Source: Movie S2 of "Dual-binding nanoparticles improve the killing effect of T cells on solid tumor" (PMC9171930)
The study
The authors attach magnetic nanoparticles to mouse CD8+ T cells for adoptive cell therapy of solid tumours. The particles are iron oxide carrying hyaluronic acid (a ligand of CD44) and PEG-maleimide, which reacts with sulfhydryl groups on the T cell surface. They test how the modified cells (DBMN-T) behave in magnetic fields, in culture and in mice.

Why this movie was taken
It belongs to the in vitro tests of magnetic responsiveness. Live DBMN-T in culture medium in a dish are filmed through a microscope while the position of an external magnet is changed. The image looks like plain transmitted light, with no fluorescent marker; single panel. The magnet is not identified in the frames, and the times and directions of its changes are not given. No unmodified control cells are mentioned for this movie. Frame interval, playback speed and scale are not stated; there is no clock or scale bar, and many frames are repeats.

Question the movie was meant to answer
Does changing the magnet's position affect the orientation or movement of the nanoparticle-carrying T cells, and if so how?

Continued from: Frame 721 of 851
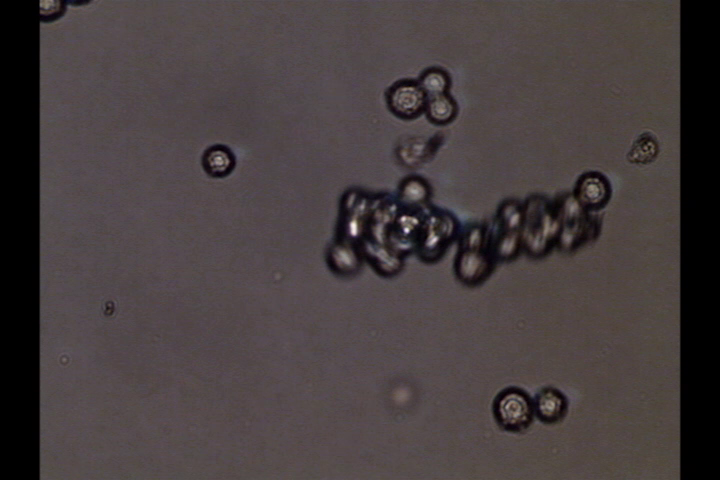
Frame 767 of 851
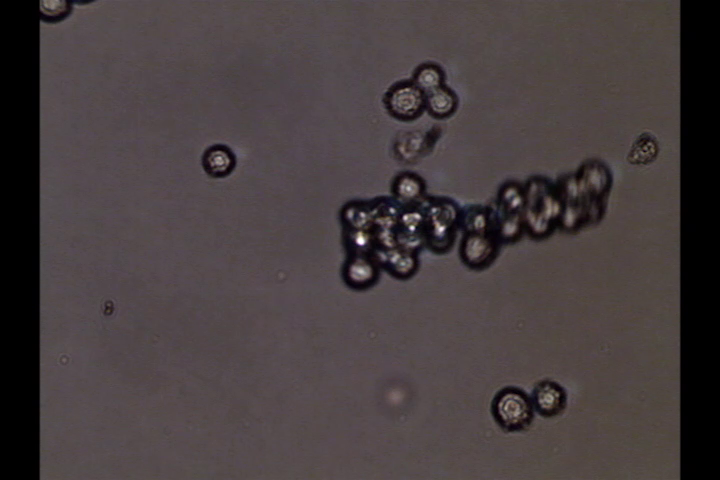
The aggregate finishes its last counterclockwise swing and settles, mostly by catching up with a field direction that has already stopped. The compass-like speck and the single granular cell turn only a few degrees in the whole interval. The block nevertheless turns roughly 15 degrees about a pivot within itself, in ever smaller steps, and its cells sharpen as they slow, probably because their particles near alignment and torque falls. At the end the arm smears again at its tip and swings by a few degrees while the block barely responds; the speck has started to move only slightly. Flexible linkage and viscous lag still fit.

The cell at the tip now smears and moves upward with the arm, having barely moved while the arm rose beneath it. This supports physical contact over mere overlap in projection. Pushing, adhesion or magnetic attraction could each explain it, and lasting attachment is unproven.

The triplet turns about 12–17 degrees and the lower pair about 11 the same way, while the isolated cell to the left neither shifts nor spins, again favouring shared magnetic torque over flow.

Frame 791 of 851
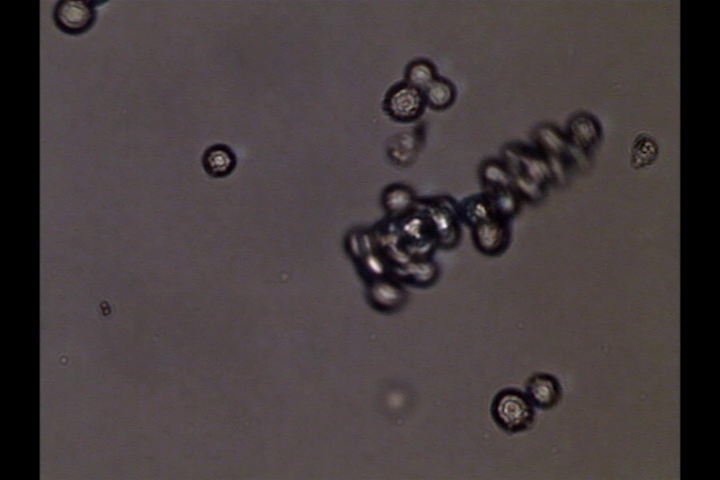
The field direction is probably still moving counterclockwise, because the compass-like speck turns nearly 25 degrees in place and the single granular cell about 20. The block, which barely responded to the start of this swing, now turns with the arm, each by roughly 20–25 degrees in one continuing motion. Smear is strongest at the block's lower-left cells and along the arm, and weak near the block's neck end, so the pivot lies there.

The triplet, lower pair and filament turn the same way by about 15–20 degrees, while the lone cell at left neither shifts nor spins. A cell at the upper-left edge moves inward, probably swinging with a group outside the field.

The tip cell travels with the arm throughout the swing, so it is in physical contact; a push from the moving tip, adhesion or a particle bridge would all look alike while the arm keeps advancing. The filament stays well ahead of the arm by a similar angle even when the aggregate nearly rests; this gap may therefore reflect a differently oriented magnetic load, not just the lag I inferred earlier.

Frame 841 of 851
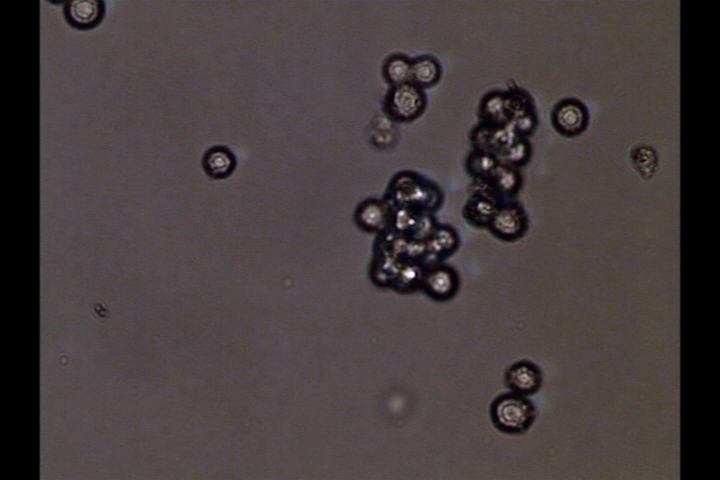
The turn now breaks the aggregate. The block rotates about 50 degrees and the arm some 43 counterclockwise, about their own positions, and a narrow cleft at the neck widens into a clear gap. The compass-like speck turns only about 25 degrees, so much of this motion is probably catch-up with a field direction that has moved less. In other magnetic suspensions, chains fragment when viscous drag during a turn exceeds the attraction between their links. Parallel dipoles side by side also repel, which may help keep these two nearly upright bodies apart. A link outside the focal plane cannot be excluded.

The tip cell is left nearly in place while the arm swings away. A thin dark strand joins them at first and is then no longer seen, so the contact was real, perhaps a particle bridge, but weaker than the force turning the arm. The cell probably carries little iron oxide itself.

The triplet, the lower pair and the granular cell turn by about 40–45 degrees too, while the lone cell at left neither shifts nor spins noticeably, strongly supporting a common field direction. Most rotation comes early, and the last two new images add only small steps. The arm's tip filaments now point up its axis, while the faint cell's filament is no longer distinct.

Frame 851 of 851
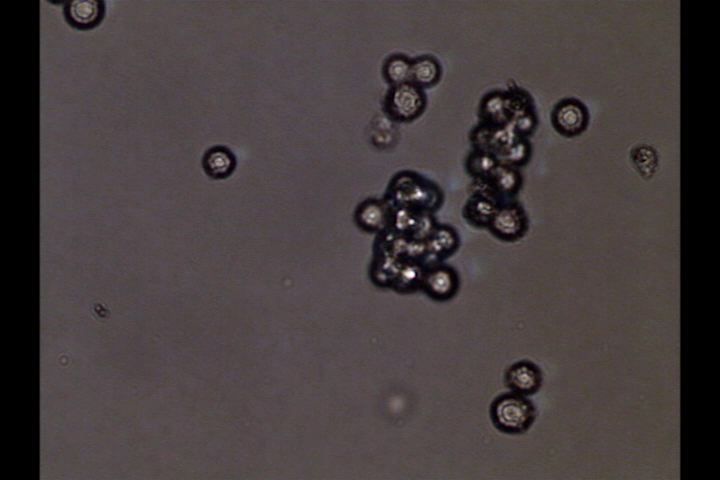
The block, the separated arm, the triplet and the lower pair cannot be seen to turn or drift over these last ten frames, because they repeat a single image. Whether the two bodies are repelling each other across the gap at the former neck, or have come to rest apart, is therefore not shown.

The movie ends with the groups reoriented and most cells still round and sharply outlined, with no obvious rupture. The earlier same-way turns of separate clusters, of a free particle speck and of a single granular cell support magnetic torque passed from bound iron oxide to cells. Single round cells differ: the lone cell of the opening recording spun both ways with the field, while the lone cell at left in this one kept its orientation, so load or its arrangement probably decides. Without a visible magnet or unmodified control cells, the magnetic link remains an inference.

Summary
Iron oxide particles attached through thiols and CD44 appear to pass magnetic forces on to whole T cells. In the opening recording (frames 1–145), cells with visible dark particle loads drifted in a shared direction past fixed specks, along the axis of a dark particle chain that kept its angle, suggesting towing in a steady field gradient. After a jump, that chain turned in place, first counterclockwise (by 205), then clockwise (to 241 and again by 337), then partly back. A branching cluster swung, rolled an arm and turned with it, and even a lone round cell spun about 15 degrees one way and 60 the other. No cell visibly crawled. Another recording followed, its dissolve beginning by 409. From 493 to 841 a free particle speck turned about 240 degrees counterclockwise, in bursts with rests between. The elongated aggregate followed by about 215 degrees, a single granular cell by about 210, the triplet by about 185 and the lower pair by about 150. The arm often led and the block caught up after the speck had stopped, as expected of a flexible joint working against viscous drag. Between 793 and 817 the neck opened. The assembly of both clusters was not shown.

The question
Orientation clearly changes: separate bodies turn the same way as free particle specks, clockwise around 301–337 and counterclockwise from 493 to 841. The specks act as compasses, so a rotating field direction is the best explanation, with the rests fitting a magnet moved in steps; broad flow would not spin bodies in place. Directed travel is clearest in frames 1–145, and later travel is small. Single cells can respond, but not all do: two lone round cells in the last recording did not spin, although one was later carried briefly by the arm. The magnet is never visible and unmodified cells are absent, so causation rests on the authors' description.

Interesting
First, some cells carry dark material on one side (frame 1). Particles may have clumped before binding, or CD44 may have been crosslinked and capped. Asymmetry is visible; its cause is a guess. Imaging iron with CD44 over time, with actin inhibited or with particles lacking hyaluronic acid, would separate these.

Second, clusters bend and eventually break (frames 301, 553, 817), so their links are flexible and limited in strength. I am confident of the bending, less of complete separation. Particle bridges, magnetic attraction and adhesion are candidates; removing the field, hyaluronidase or LFA-1 blockade would test them. Clustering could also affect vessel passage and killing.

Third, response varies: total turning ran from none in the lone left cell of the last recording to about 210 degrees in the single granular cell. Size alone does not explain this, since the large aggregate outran the small pair. Iron load, its asymmetry or dish contact could; I am moderately sure load contributes. The granular cell looks unhealthy, so dying cells may bind more particles. Measuring iron and viability per cell alongside rotation and towing speed, with unmodified controls, would test it.

